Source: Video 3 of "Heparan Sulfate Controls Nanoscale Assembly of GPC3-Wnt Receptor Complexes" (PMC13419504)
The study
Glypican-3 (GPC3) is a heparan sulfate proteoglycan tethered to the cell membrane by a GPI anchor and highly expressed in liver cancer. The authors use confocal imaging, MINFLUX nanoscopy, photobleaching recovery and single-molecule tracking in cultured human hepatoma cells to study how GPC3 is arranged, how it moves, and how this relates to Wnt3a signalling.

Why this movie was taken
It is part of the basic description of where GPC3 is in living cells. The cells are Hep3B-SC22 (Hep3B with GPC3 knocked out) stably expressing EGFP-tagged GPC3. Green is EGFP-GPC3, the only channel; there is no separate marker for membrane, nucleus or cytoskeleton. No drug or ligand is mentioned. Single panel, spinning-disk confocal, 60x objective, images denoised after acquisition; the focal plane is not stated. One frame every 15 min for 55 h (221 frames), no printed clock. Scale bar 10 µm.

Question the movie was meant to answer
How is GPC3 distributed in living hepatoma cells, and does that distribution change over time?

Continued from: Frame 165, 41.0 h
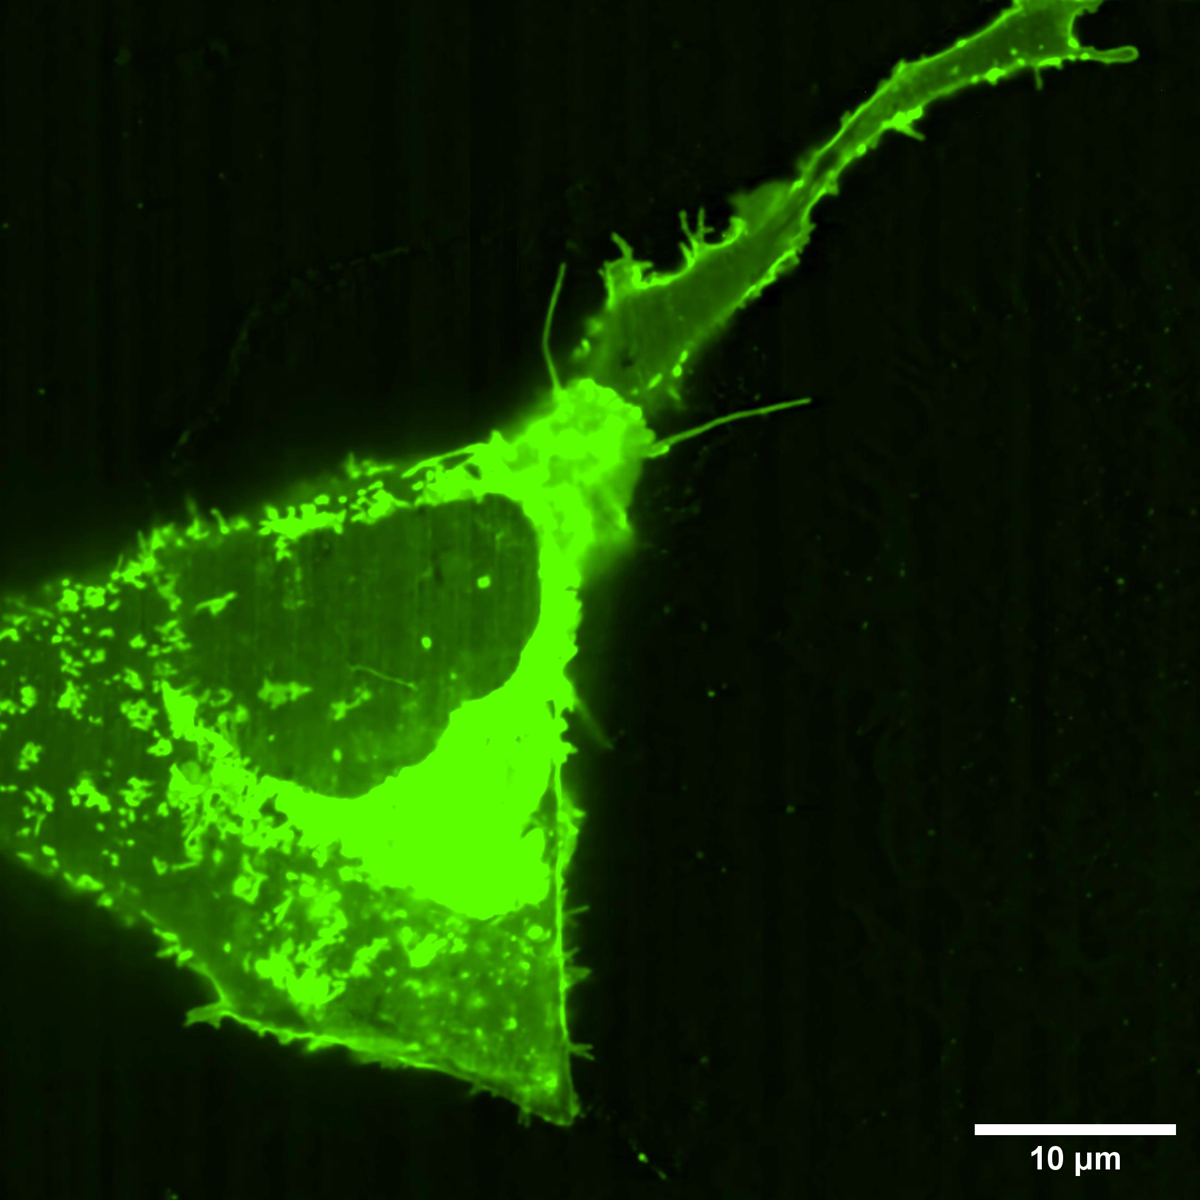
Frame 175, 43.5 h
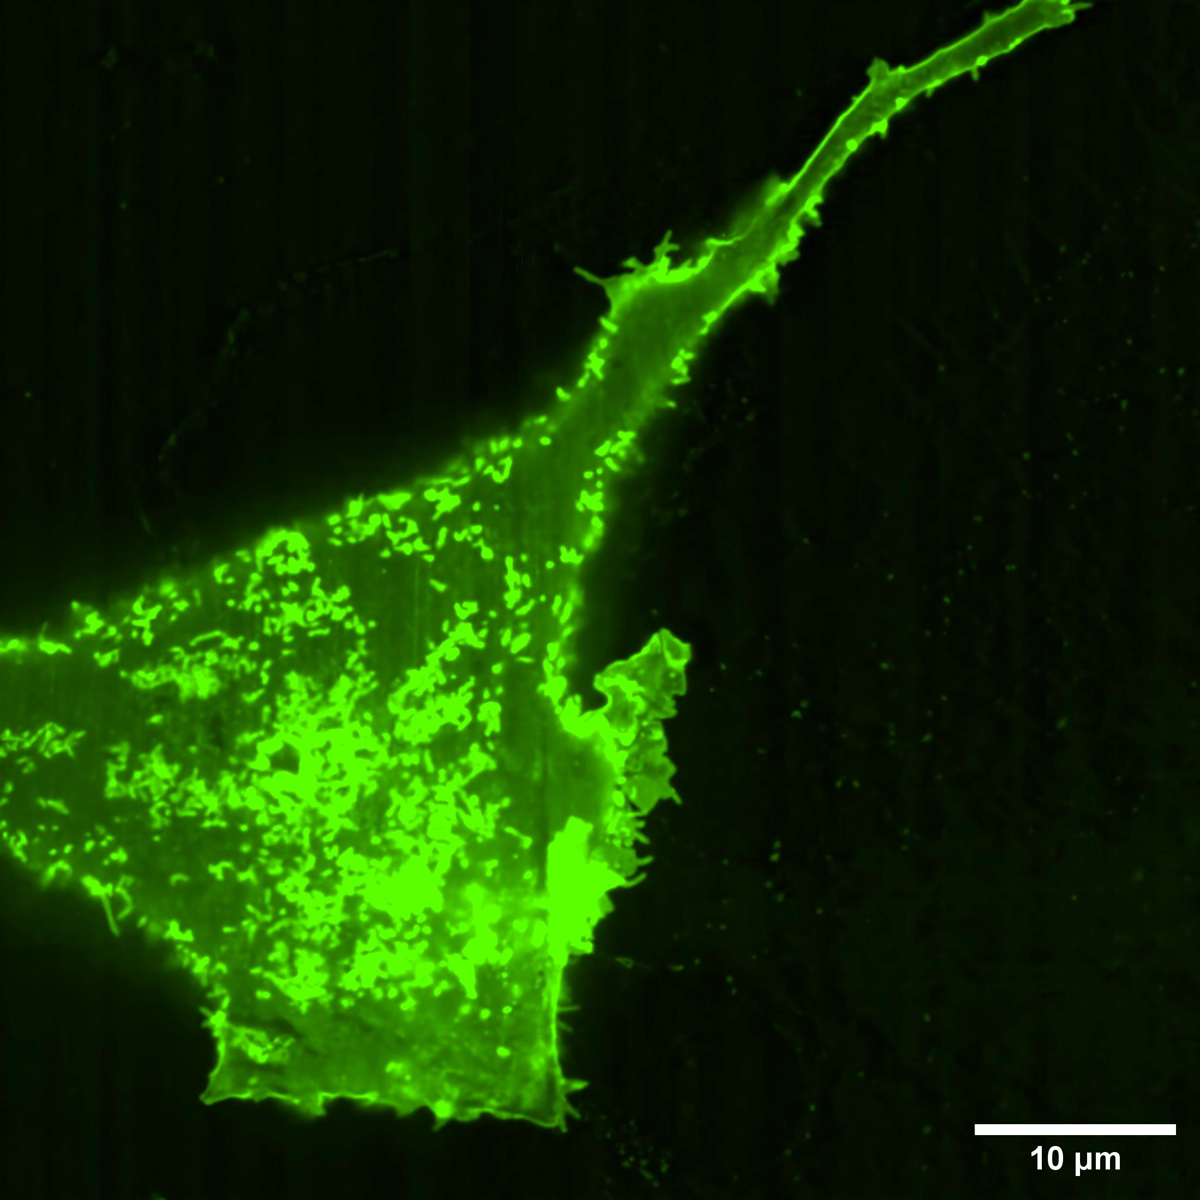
The cell dismantles its giant crescent without rounding up, then opens a new protrusive front on its long-straight flank. By 41.2 h, one frame later, the saturated band has already shrunk to a lower-body patch and a neck mass, and GPC3-coated rods repopulate the cleared area. Reversal within 15 min favours a dorsal ruffle over folds crowded beside a nucleus, though a moving nucleus isn't excluded. By about 41.8 h the folded neck mass also clears into smooth sheet, perhaps supplying membrane for it.

The lower end squares off, mostly by 42.2 h, as its left corner advances about 4 µm with few rods in the new area. Meanwhile the neck narrows and the arm loses its fanned tip, so growth there has probably stalled.

Dense folds gather near the flank by 42.8–43.0 h. By 43.5 h a ruffled lobe extends about 5 µm beyond it, probably driven by branched actin. A saturated patch stops sharply along the old edge, perhaps a persistent actin cable or adhesion line. Folded membrane may feed this front, but the timing alone doesn't show that.

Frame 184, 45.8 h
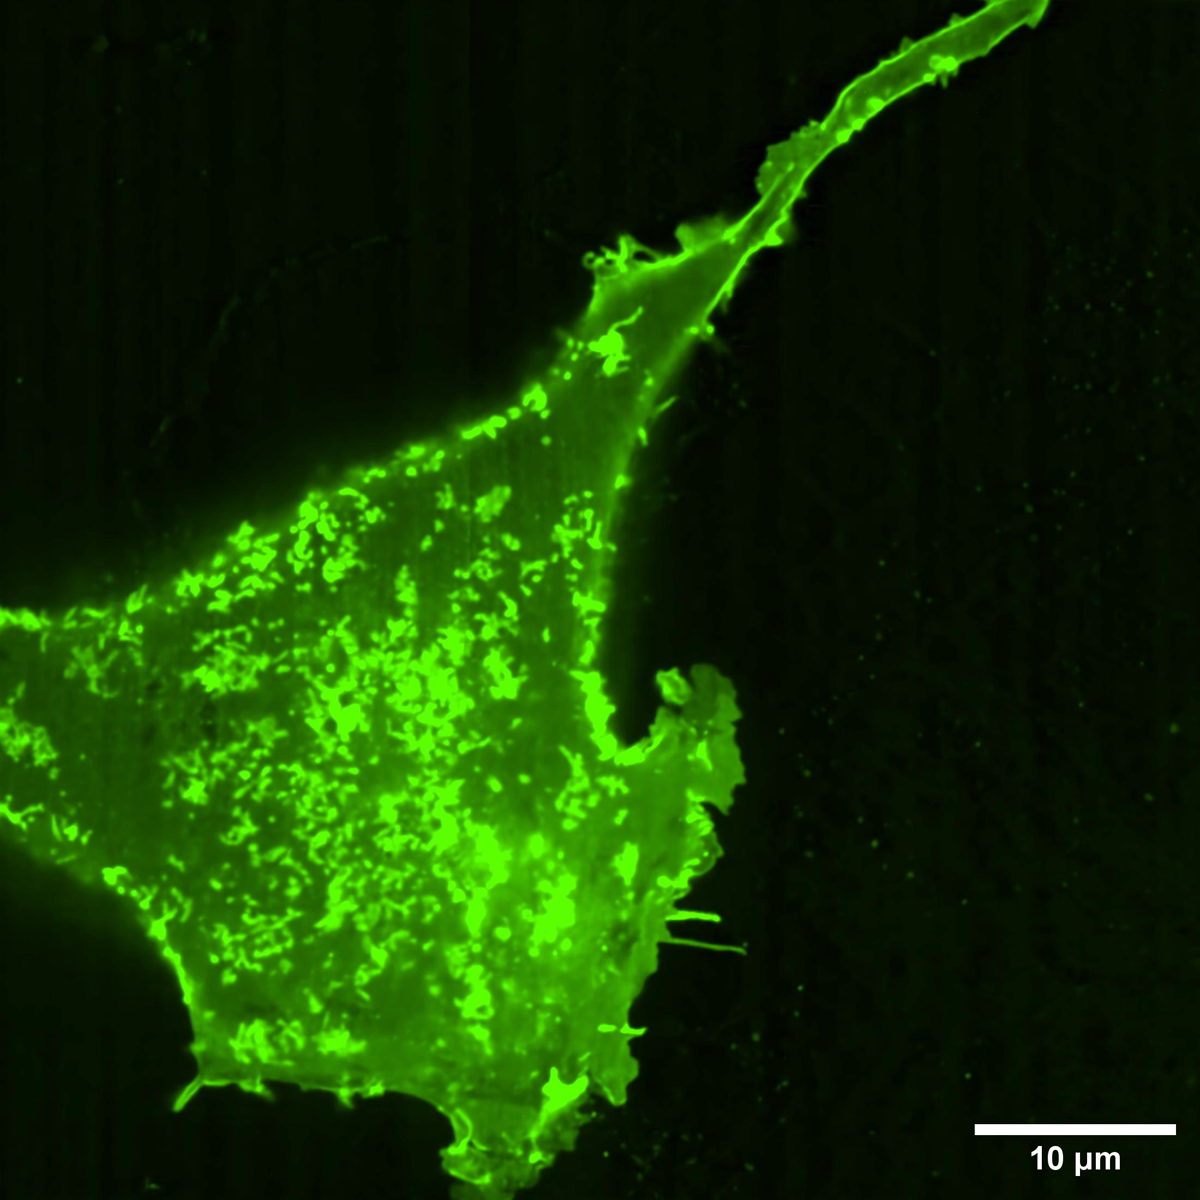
The cell turns its new flank front into lasting territory, but only after an initial failed attempt. The first lobe had largely withdrawn by 44.0 h, leaving a spike and a small flap, and another ruffle formed at 44.2 h. From 44.5 h the flank advanced more steadily, and by 45.8 h it stood roughly 4–8 µm beyond its old edge, tipped by an upward-curling ruffle. Short-lived protrusions followed by net gain fit branched actin repeatedly pushing until new adhesions hold.

The saturated flank patch vanished with the first withdrawal, so it was probably piled-up ruffle membrane. A GPC3-poor streak persisted near the old edge until about 45.5 h, consistent with the cable or adhesion line I proposed. By 45.8 h it was indistinct and GPC3-coated rods populated both sides.

Meanwhile the dense central patches loosened. By 45.8 h another ruffled lobe had emerged at the lower end, extending protrusion around that corner. Stored folds may have supplied this spreading, but their turnover alone could explain the loosening. The arm stayed thin, with only small ruffles.

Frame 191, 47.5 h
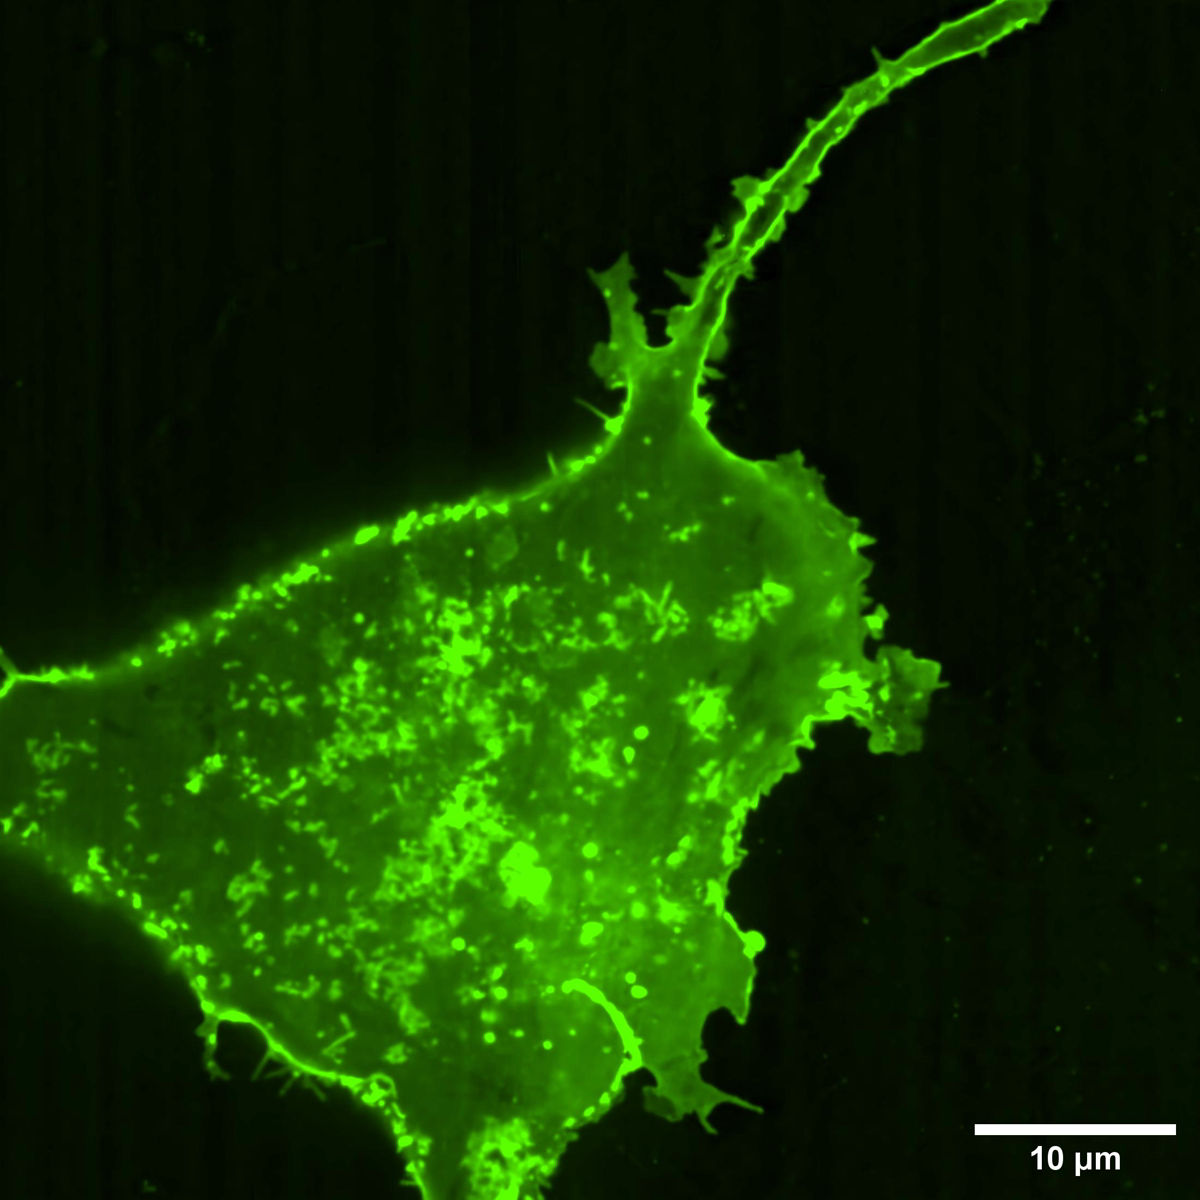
The cell turns its flank front into a broad new leading region by sending out a narrow pioneer and filling in behind it. The lobe grew roughly 10 µm toward the arm by 46.2 h, then thinned to a spike at 46.5 h while its tip held position, as expected if the tip had adhered. By 47.2 h GPC3-coated sheet had filled most of the notch, taking the upper flank about 12 µm beyond its old edge, much like the notch closure at 29.5–30.0 h. Short GPC3-poor streaks in the sheet may be new adhesions. The sheet starts nearly rod-free, then rods appear in its inner part, so folds rebuild behind the front.

The neck and arm narrow, and by 47.5 h the opposite lower corner draws in about 3–4 µm, leaving fibres, which suggests the cell is repolarising toward the flank. The lower end extends out of view. A GPC3-bright curved line where its two lobes met is probably a seam of folded membrane. Bright round bodies nearby could be endosomes or blebs.

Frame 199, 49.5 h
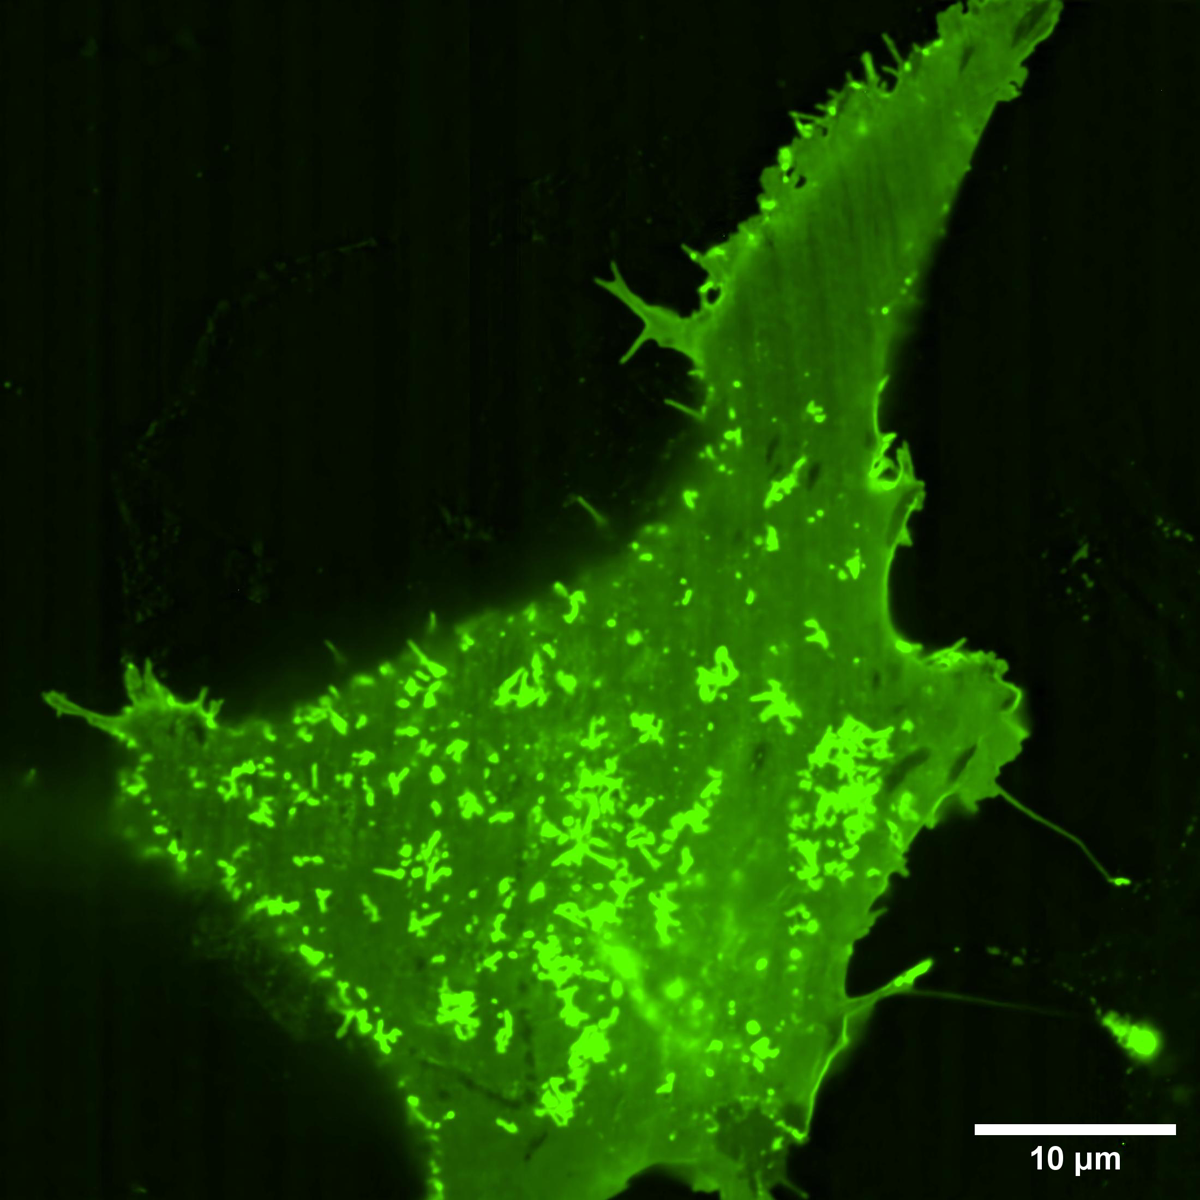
The cell is moving its weight toward the long arm, reviving that arm as a front while letting go of the opposite corner. The neck filled first. Then, mostly between 48.5 and 49.2 h, the arm widened from about 2 µm to 8 µm, with GPC3-coated ruffles and spikes on its outer edge and few rods inside. This fits actin-driven spreading along an anchored process, and shows the flank repolarisation I proposed at 47.5 h was only partial.

The left corner thinned and pulled into view between 48.8 and 49.2 h, probably as rear adhesions failed. Its hazy edges suggest a margin lifted above the plane, and its slack may have fed the arm.

The flank repeatedly ruffled and withdrew, yet its middle gained roughly 7 µm. Dark, elongated GPC3-poor patches there from 49.2 h may be new adhesions. By 49.2 h a GPC3-bright body hung on a fibre beyond this edge; by 49.5 h it lay about 6 µm farther out on a fainter tether. It may be a membrane fragment being pulled or drifting away, though complete release wasn't seen.

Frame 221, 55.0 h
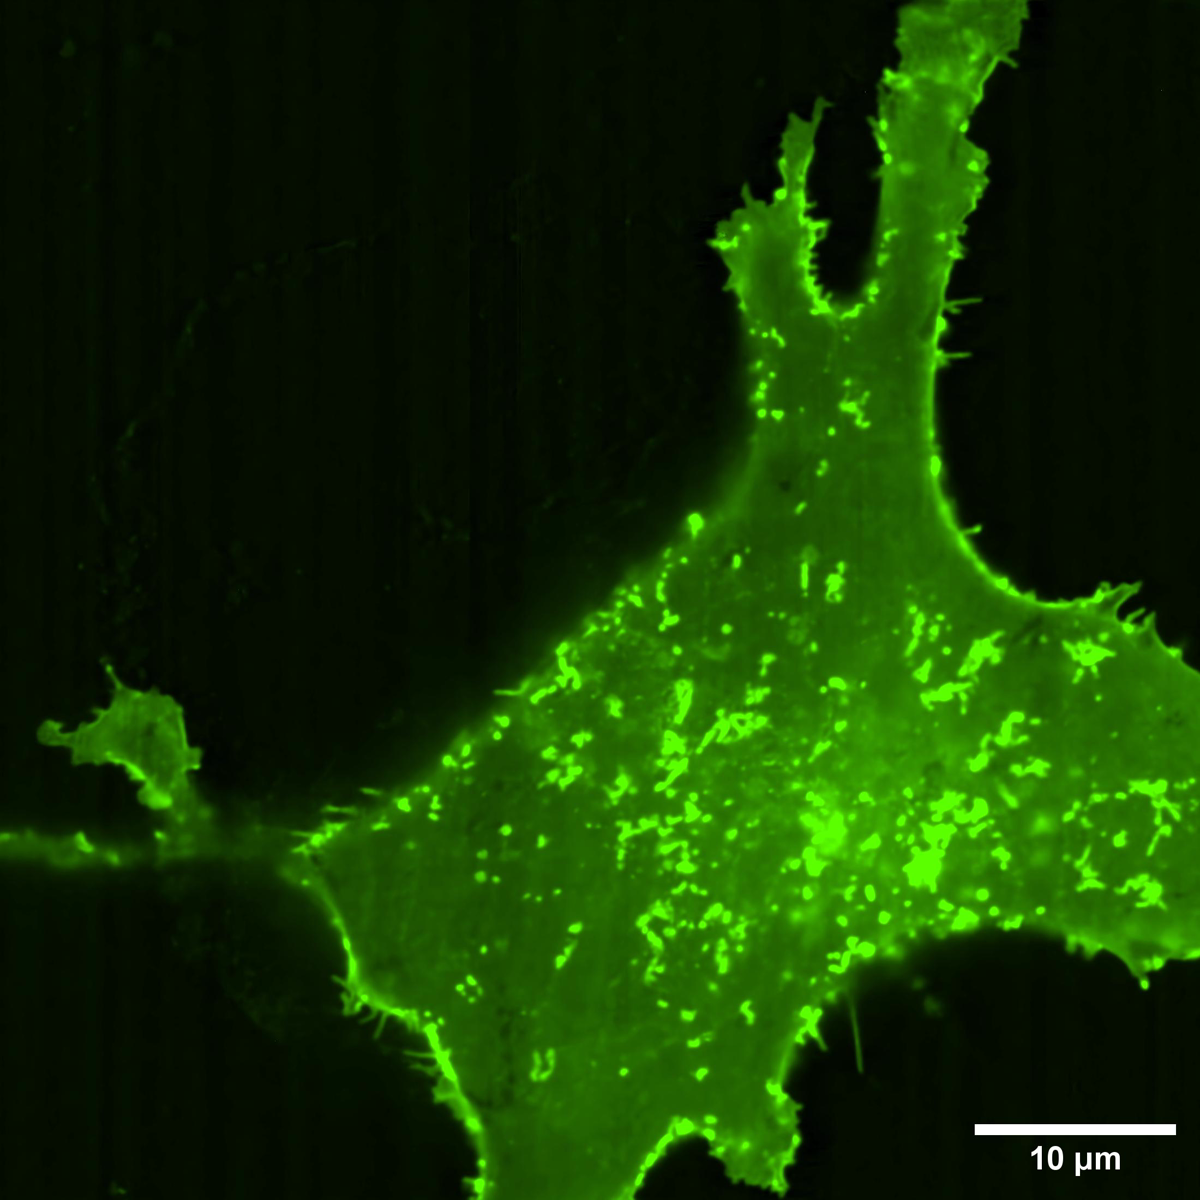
The cell now makes its flank the main front and draws the opposite corner into a tail, so the shift toward the arm I described at 49.5 h did not last. The flank first cycles through narrow, blunt and spiky forms. Between 53.2 and 54.0 h, it sends out a smooth, GPC3-coated lobe roughly 19 µm wide, advancing at least 9 µm and out of view, probably by branched-actin spreading. The lobe starts almost rod-free, but rods populate it by 55.0 h, again showing folds following fresh membrane.

The tail stretches out of view, then thins sharply after 54.0 h. Its haze suggests lifting, while an 8 µm flap stays stuck at the old corner. The arm's neck narrows and re-widens, and by 55.0 h its end is split by a 10 µm cleft, probably where membrane retracted between adhesions.

Over 55 h, GPC3 remains a continuous membrane coat while its bright pattern keeps remodelling with surface shape. Its signal on flat membrane rose two- to threefold in the first 11–13 h but has stayed roughly steady in these last hours, so the late pattern changes probably reflect membrane shape more than GPC3 amount.

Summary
GPC3 is held in the plasma membrane by its lipid anchor, so EGFP-GPC3 follows the membrane wherever this hepatoma cell moves it. At 0 h it coats the whole visible surface, including long fibres, with brighter rods that are probably microvilli or folds. Over the first 11–13 h the signal on flat membrane rises two- to threefold, so the coat probably gains GPC3. Until 18.5 h the cell alternates spreading with retraction, throws up probable dorsal ruffles (10.5–12 h), and fills its arm with a dense bulge (about 13–18 h). It rounds abruptly at 18.8 h, then blebs and respreads by 21.2 h. Mitosis is likely, but division was not seen. Rods are sparse during this rapid respreading and dense again by 22.8 h, suggesting that folds store spare membrane. The cell then repolarises repeatedly: a new arm (shot out at 34.2–34.8 h), a run of large ruffles (37.2–41.0 h) ending in a giant crescent that collapses within 15 min, and a flank front (from 43.5 h) that dominates by 55.0 h. Actin, adhesions and tension probably drive these changes, but none was labelled.

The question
The movie answers partly. GPC3 lies along the entire visible membrane as a continuous, uneven coat: diffuse over flat sheet, brighter in rods, ruffles and edges, and locally sparse in streaks (0.0, 14.5 and 55.0 h). The bright pattern clearly changes, from scattered rods and curls (0.0 h) to dense fields and a bulge (14.5 h), a bright rim (21.2 h), a crescent (41.0 h) and small clumps and dots (55.0 h). Flat, unsaturated membrane gives a second answer: its signal climbs two- to threefold by 11–13 h, is only a little over half its pre-rounding level at 22.0 h, partly recovers by 23.5 h and then stays roughly steady. Folding cannot explain the early rise, the background does not share it, and fixed streaks stay visible during most of it, so rising surface GPC3 is likely; drift in illumination or focus is not excluded. Whether GPC3 concentrates within rods and ruffles is unresolved, because folding, height and saturation also change brightness, and there is no membrane reference. Surface and internal pools cannot be separated, and this is essentially one cell.

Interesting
1. Stored folds may buffer surface area. Rods cover about 30% of the body after the first retraction and 10% once the cell has respread (3.5 h); they are sparse again in the post-rounding spread (11% of the upper body at 22.0 h) and back to 23% by 22.8 h. Spreading at 29.5–30.3 h kept its rods. Moderate confidence. Test with membrane dye, F-actin and ezrin markers, and measure membrane tension during osmotic stretch.

2. The cell leaves GPC3 behind, as swollen fibres (21.2 h), dots (28.0 h) and perhaps the flap at 55.0 h, which is still close to the tail. The arm of 34.2–34.8 h follows such dots. Deposition is fairly secure; guidance is speculative. Test by staining the substrate for GPC3, a membrane dye and TSPAN4 (migrasomes), then asking whether GPC3-knockout cells follow GPC3-positive trails, and whether trails carry Wnt3a.

3. GPC3-poor streaks often stay put for hours, as on the flank from about 1.5 to 18.5 h, and vanish on rounding. Adhesions may exclude the bulky proteoglycan, as they exclude the larger mucin MUC1 [PMC12752613]. Low to moderate confidence. Test with paxillin and a lipid-anchored control protein under TIRF, comparing GPC3 lacking heparan sulfate.

